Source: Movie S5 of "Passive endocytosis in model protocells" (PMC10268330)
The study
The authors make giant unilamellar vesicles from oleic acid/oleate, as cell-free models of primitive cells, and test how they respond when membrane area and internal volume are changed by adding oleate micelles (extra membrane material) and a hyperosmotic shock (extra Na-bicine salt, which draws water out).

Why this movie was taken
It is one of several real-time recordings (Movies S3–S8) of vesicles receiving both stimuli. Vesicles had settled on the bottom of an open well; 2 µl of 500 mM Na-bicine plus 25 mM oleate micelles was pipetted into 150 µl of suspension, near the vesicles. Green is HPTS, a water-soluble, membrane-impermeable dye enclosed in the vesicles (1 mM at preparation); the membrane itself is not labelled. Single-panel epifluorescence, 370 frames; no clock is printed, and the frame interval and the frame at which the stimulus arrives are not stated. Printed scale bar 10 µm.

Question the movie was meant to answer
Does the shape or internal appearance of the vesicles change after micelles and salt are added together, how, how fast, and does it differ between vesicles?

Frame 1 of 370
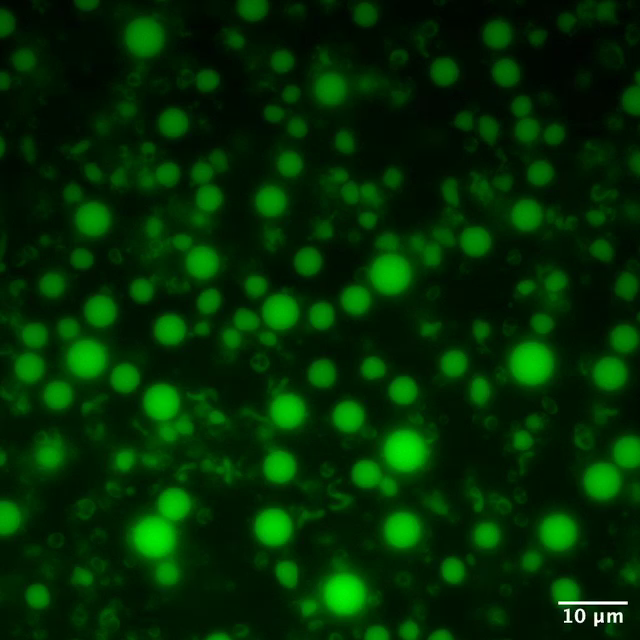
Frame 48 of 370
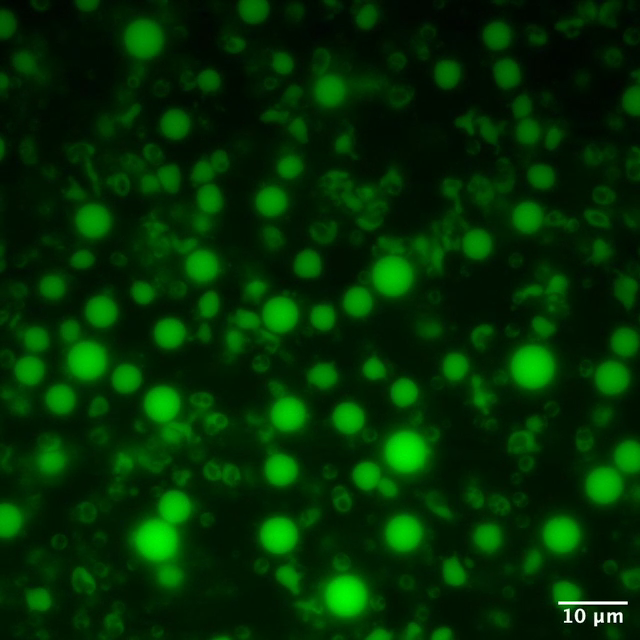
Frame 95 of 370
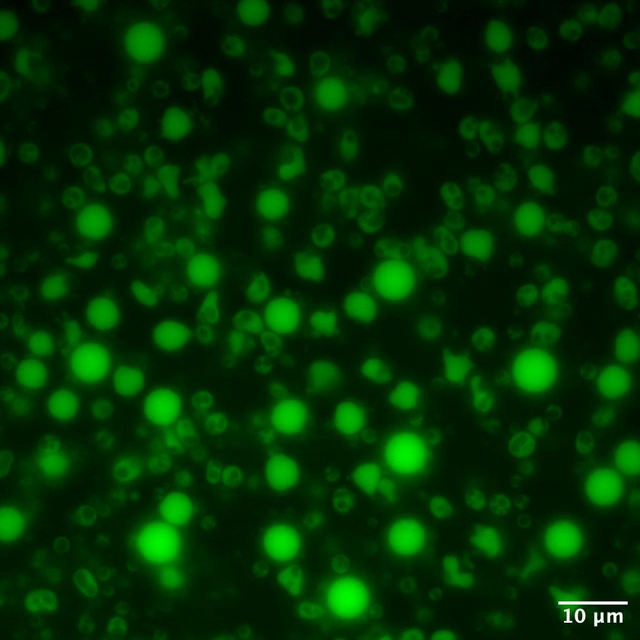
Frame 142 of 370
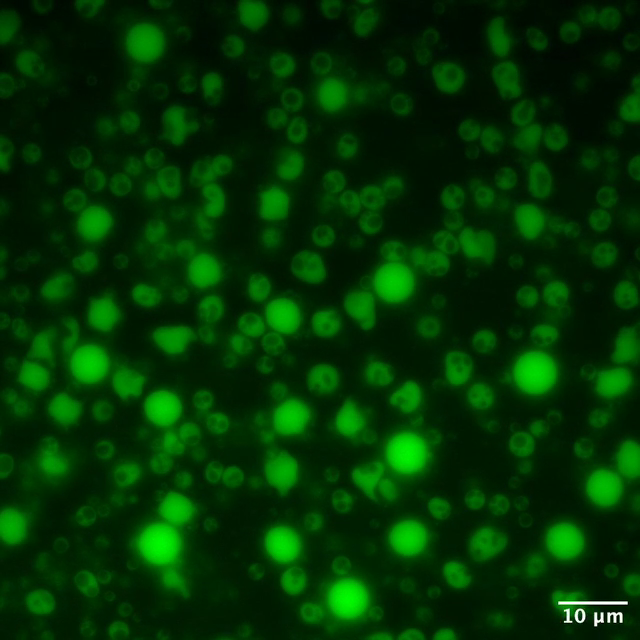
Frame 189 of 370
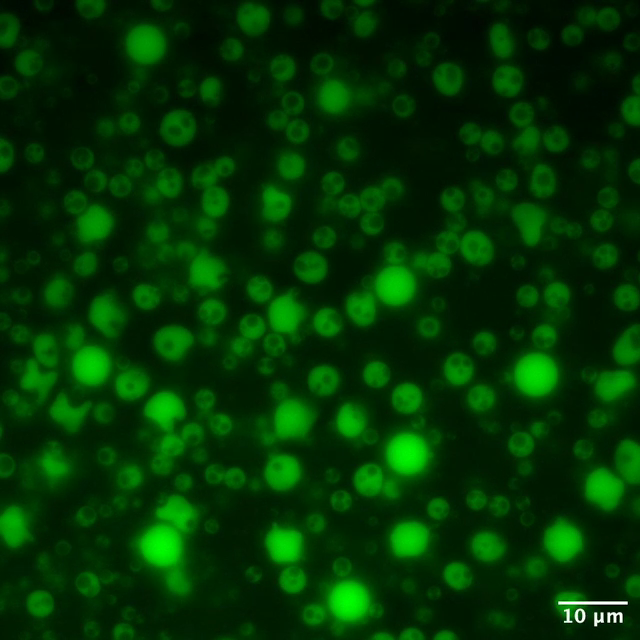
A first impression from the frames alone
Final spheres look too large for vesicles that are supposed to have lost water. Measured in the earlier notes: these vesicles end about 9% wider with total HPTS not reduced. If they are spheres, the outer volume is up about 30% (1.09 cubed). Inference: the visible pockets have radii well below half the vesicle's, so each occupies only a few percent of that volume and may not account for the gain. Either the lumen took in water after the deformation, or the final vesicles are flattened and only look round from below, or many unresolved pockets are present. Central dimming cannot decide: a swollen sphere and an oblate of the same width, each conserving dye, give the same mean column signal. A hyperosmotic stimulus predicts a smaller lumen, so the recovered round shape may include reinflation as well as membrane storage.

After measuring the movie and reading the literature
Swallowed pockets may explain larger final vesicles
Most fatty-acid vesicles given extra membrane and salt end about 6-7% wider than they began, and the pockets of outside fluid they swallow account for roughly half to all of the extra volume, so refilling beyond the starting volume is neither needed nor excluded.

The decisive test, a confocal stack of the same vesicles before and after, cannot be run from this movie. All volumes here assume round means spherical.

The first reader noted that vesicles which turn angular and then round finish about 9% wider, and argued that a 30% larger volume is too much for vesicles that should have lost water.

The widening is real in Movie S5 but smaller. Of 22 vesicles of 3.5-4.7 um, 20 widened by edge position (median 1.070) and 18 by model fit (1.061); four did not by fit. Neighbours not yet deformed at the same frames stayed at 0.99-1.00 while re-rounded ones were at 1.10-1.13, so background and focus are poor explanations. Pockets bias the measured width up to 2%. Outer volume is up about 14-19%.

Do pockets fill that? The signal missing from each vesicle, compared with an unpocketed sphere, rose in 22 of 22, from about 0.06 to 0.15; the estimator recovered simulated pocket volumes to within about 0.03. Three never-angular vesicles showed no rise; a fourth rose slightly and also widened. Before deformation there was a small rise, 0.058 to 0.077, a caution about the baseline. Vesicles missing more signal gained more width (Spearman 0.56, p=0.007).

The resulting lumen volume depends on that baseline. Taking the raw fraction, the median is 0.957-1.003 and 5-11 of 22 exceed their start. Subtracting the baseline, it is 1.033-1.083 and 13-17 of 22 exceed it. Pockets therefore explain about half to all of the gain. Net swelling is not required, and not excluded.

The lasting osmotic challenge is also small: about 6.6 mM extra Na-bicine once mixed, which I infer removes 4-5% of lumen water. Water may leave during the local pulse and return. That is untested.

Width peaked at 1.13 and then fell in 21 of 22, and was still falling at the end. Relaxing flattened shapes would do this, so residual flattening may contribute.

Other movies do not secure the result. In S4 ten deforming vesicles ended at 1.087, but its two non-deforming vesicles also widened. S3 did not repeat it.

The nearest known result is the source paper's own SI calculation, where a vesicle with three compartments ends about 2% wider although its lumen lost a third of its water. Phospholipid work describes engulfed outside fluid and reinflation. What is left as new is the measured size of the gain and its overshoot in one movie.

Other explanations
1. Lumen swollen above its starting volume: about 20%. For: 13-17/22 under baseline-subtracted pocket fractions. Against: 5-11/22 under raw fractions; width falls after re-rounding in 21/22. Deciding test (confocal stack before and after) cannot be run.
2. Water lost transiently then regained up to the starting volume as the bolus disperses: about 40%, compatible with the best explanation. Untested: no lumen volume in the angular stage, no measured shrinkage beforehand.
3. Final shapes slightly flattened: about 25% as a contributor. For: overshoot to 1.13 and continuing decline. Against: circular outlines. The S2 render cannot give an aspect ratio.
4. Blur, focus, background: under 10% as main cause in S5 (same-time control; fitted blur not up). In S4 and S3 this rival is not excluded, because non-deforming vesicles also read wider.
5. Many unresolved pockets: about 20% as a minor addition; partly confounded with the estimator's 0.06 baseline.

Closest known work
Nearest: PMC10268330 (source, opened). Same: final outer sphere larger than the start because compartments hold outside fluid. Differs: an estimate, with a lumen losing a third; left over are the measured 6-7% width gain, the transient 13% peak, and the correlation with missing signal.
PMC10859933 (opened, passages): osmotic cycling of phospholipid GUVs; deflation invaginates, later inflation returns some area and pinches off other buds inside. Differs: no micelle feeding, 10-50 um vesicles, imposed hypotonic step.
PMC8785185 (opened, passages): deflated GUVs form daughters filled with outside fluid on rinsing. Differs: no added membrane, water rinse, daughters about 5 times smaller than the parent.
PMC10058475: abstract only, osmotic role proposed for such daughters.

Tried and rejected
Fixed-threshold widths (background doubles). Whole-vesicle HPTS as volume: height and concentration are not separable, and HPTS is pH sensitive (established). Aspect ratio from S2 (axial blur). S3 as replicate: did not repeat, poor tracking. S4 as clean replicate: controls widened too. S6: no output. Never-angular large vesicles as the sole width control: four only, and one widened 11.7%.

